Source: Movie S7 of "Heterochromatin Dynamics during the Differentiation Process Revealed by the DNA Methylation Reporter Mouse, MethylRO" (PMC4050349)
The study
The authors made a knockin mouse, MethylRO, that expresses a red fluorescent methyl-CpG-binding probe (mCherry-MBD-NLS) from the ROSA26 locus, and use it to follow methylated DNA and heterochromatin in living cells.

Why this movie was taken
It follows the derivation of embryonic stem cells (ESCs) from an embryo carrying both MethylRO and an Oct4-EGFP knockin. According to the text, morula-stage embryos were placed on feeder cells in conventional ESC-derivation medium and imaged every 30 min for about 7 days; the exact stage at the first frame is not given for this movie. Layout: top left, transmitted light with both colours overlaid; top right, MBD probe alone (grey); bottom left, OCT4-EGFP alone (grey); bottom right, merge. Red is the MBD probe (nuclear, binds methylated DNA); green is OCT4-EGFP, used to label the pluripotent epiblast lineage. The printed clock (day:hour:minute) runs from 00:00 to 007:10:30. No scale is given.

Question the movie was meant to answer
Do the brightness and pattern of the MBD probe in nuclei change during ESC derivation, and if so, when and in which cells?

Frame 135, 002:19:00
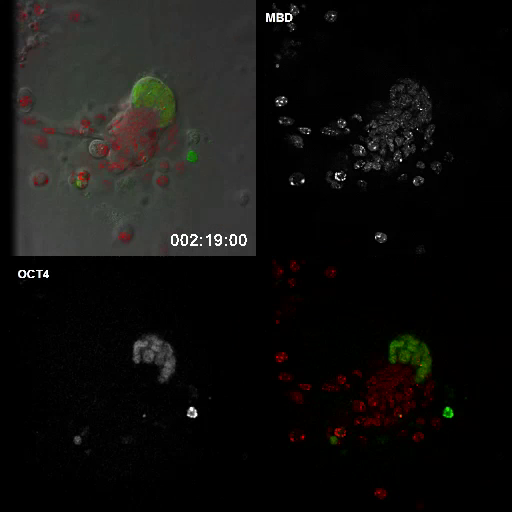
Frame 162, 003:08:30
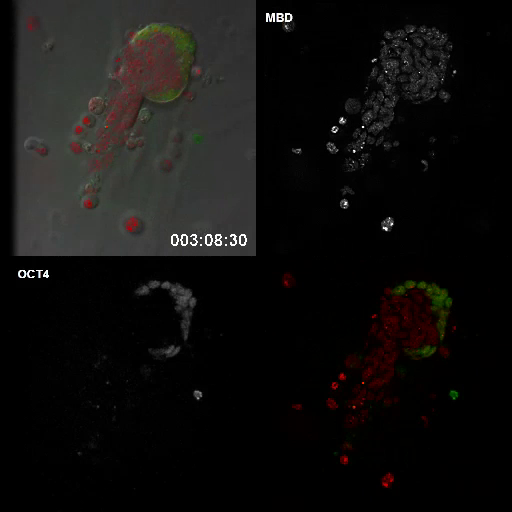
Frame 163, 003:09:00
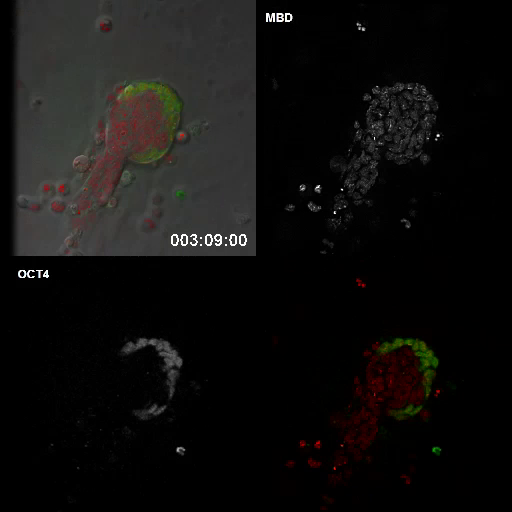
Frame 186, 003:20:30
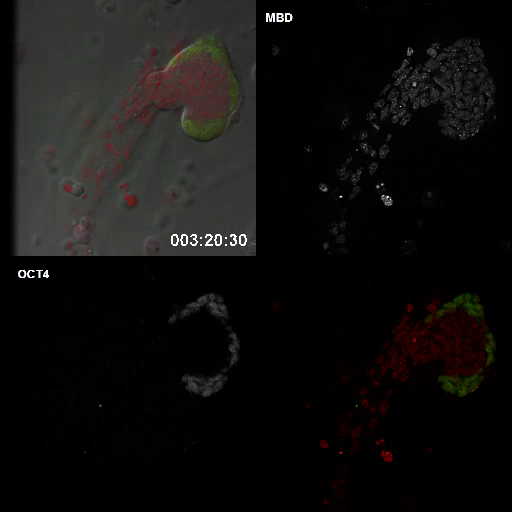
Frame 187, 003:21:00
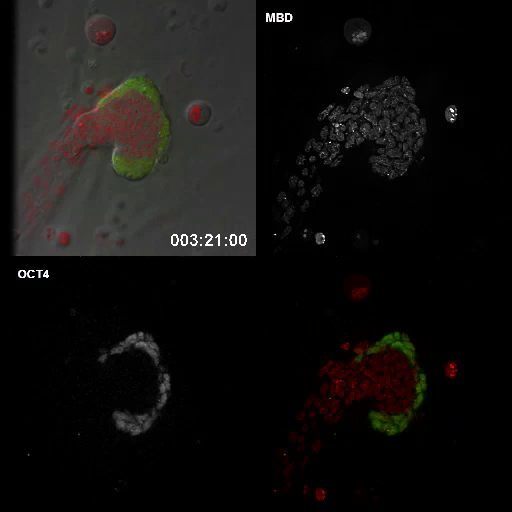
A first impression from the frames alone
OCT4-positive cells spread around OCT4-negative tissue until they enclose it, an inside-out arrangement for a pluripotent outgrowth. Seen: the positive cells are a compact cap on one end of OCT4-negative tissue at 002:13:00, an arc at 003:08:30, a nearly continuous layer at 004:16:30, and a multilayered ring by about 006:09:00. The negative tissue stays continuous with the stalk through the last gap in the ring. Known: in embryoid bodies and ICM outgrowths, differentiated endoderm usually lies outside and OCT4-positive cells inside. Inference: the core may be the tissue already present beneath the cap on day 2 (polar trophectoderm- or endoderm-derived) and overgrown by epiblast, as expected if the two tissues differ in adhesion or surface tension. The rival reading is that the core arises by OCT4 loss in epiblast daughters. Continuity with the stalk favours envelopment, but one plane cannot exclude OCT4 loss.

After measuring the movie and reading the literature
Pluripotent cells wrap around non-pluripotent tissue
In one filmed mouse embryo making a stem-cell outgrowth, a small OCT4-positive cluster that first lay within OCT4-negative tissue came to its surface and, over about three days, closed round a growing OCT4-negative mass in the single imaged plane; which cells built the inner mass, and why, was not tested.

What this film cannot show comes first. It is one embryo, apparently in one plane, without lineage markers and too coarse for tracking. Core ancestry, closure in three dimensions, mechanism and frequency are therefore untested, and no other movie of the paper supplies them.

The pattern itself is real: 1 of 1 derivation filmed. OCT4-positive cells change from cluster to cap, horseshoe and ring round OCT4-negative tissue. They cover roughly 205-220 degrees of the core at 003:08:30, about 290 at 004:16:30, 316-320 at frame 240 and the full circle by late day 6, under an adaptive and four fixed thresholds. The first reader's 'nearly continuous' at 004:16:30 is early by a gap of about 70 degrees facing the stalk. Values before frame 200 depend on method: one version gave 28-140 degrees at 162-186 because it lost parts of the thin arc. Coverage also fluctuates between 168 and 211. Most field jumps leave it nearly unchanged, but in one analysis the last step to closure straddles a jump.

The film also shows an earlier reversal. At frames 88-100, OCT4-negative nuclei lie outside the positive cluster in 74-88% of directions; by 116-132 this is 21-31%. In this plane, the positive cells go from mostly embedded to exposed before they spread.

I favour envelopment of existing tissue, at about 0.7. The negative lobe is present as the bright cluster appears, is continuous with the stalk until the last gap closes, and is larger than the cap at frame 162. Only 4-5% of nuclei have intermediate OCT4 during spreading. Expansion inside the core is comparable with its growth in three of six windows; three are uninformative, and the control shows poor sensitivity below 2%. Against this, intermediates rise to 30/209 and 36/375 nuclei late, so some OCT4 loss is possible. Core identity is a guess.

Figure 6A prints stills of the course and Figure 6E-G measures 'OCT4-nega cells', but the passages read do not describe the arrangement. Figure S3 validates the reporter and does not show derivation. The nearest paper opened, PMC7788919, shows pluripotent wild-type cells moving from core to shell in mixed ES aggregates. What is left as new is the same direction of movement in one unmanipulated embryo outgrowth, with an OCT4-negative core. The group's 2010 paper could not be read and may already show it.

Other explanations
A. Core largely made by OCT4 loss in positive daughters (about 0.18). For: late rise of intermediates to 14% and 10%; a few dim-green nuclei within the border; no tracking. Against: core precedes ring; 4-5% intermediates during spreading; late interior expansion. Blur and raised green background may also create intermediates.
B. Section effect: ring is a slice through a one-sided sheet, or a focus change (about 0.12). For: one plane, repeated repositioning, last closure step near a jump at 261 in one analysis. Against: gradual rise to 320-336 deg before that jump, near-equal coverage across most jumps, positive layer at the rounded free surface in DIC. Closure above and below is not shown.
C. Spreading by migration v growth: cannot tell. A 21 h area doubling could suffice for growth; coverage is stalled or fluctuating from about 168 to 216.
D. Stalk tissue drawn into the head rather than overgrown: cannot tell; the stalk shortens against the head between 205 and 245.

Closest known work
Nearest, opened: PMC7788919 (passages). In mixed wild-type and E-cadherin-null ES aggregates, wild-type cells begin as a core, extend to the surface at about 40 h and form a shell round the null cells; attributed to surface polarity, without endoderm differentiation. Same: undifferentiated cells go from inside to an outer shell. New here: an intact embryo's outgrowth, unmanipulated adhesion, and an OCT4-negative core that grows with it; n=1.
PMC9481465 (passages): ES, TS and XEN sorting by cadherins and cortical tension; XEN envelops ES then TS. No passage read shows ES enclosing TS.
PMC8826647 (passages): polar trophectoderm forms extraembryonic ectoderm in cultured embryos when trophectoderm tension is released. Bears on core identity only.
PMC3925315: abstract opening only, adhesion sorting in embryoid bodies.
Yamagata et al. 2010, the group's earlier derivation-imaging paper, was searched for and not found, so not read; it is the likeliest prior report.

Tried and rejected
Mitotic-figure counts: detector mostly picked ordinary or detached nuclei. First segmentation lost the dim cap at 186. First displacement fit mixed core and stalk; redone in the core with controls. Fixed-threshold coverage in a check gave far lower early values by dropping arc fragments; redone with a common centre in a check. Position of intermediate nuclei (0 in core at all 5 frames) is circular, since the core mask excludes green pixels; not used. mmc9 as the same embryo: matching inconclusive. Single-nucleus tracking not attempted: about 6 px per nucleus, 30 min steps. Literature searches for an OCT4-positive ring round an extraembryonic core gave no match.

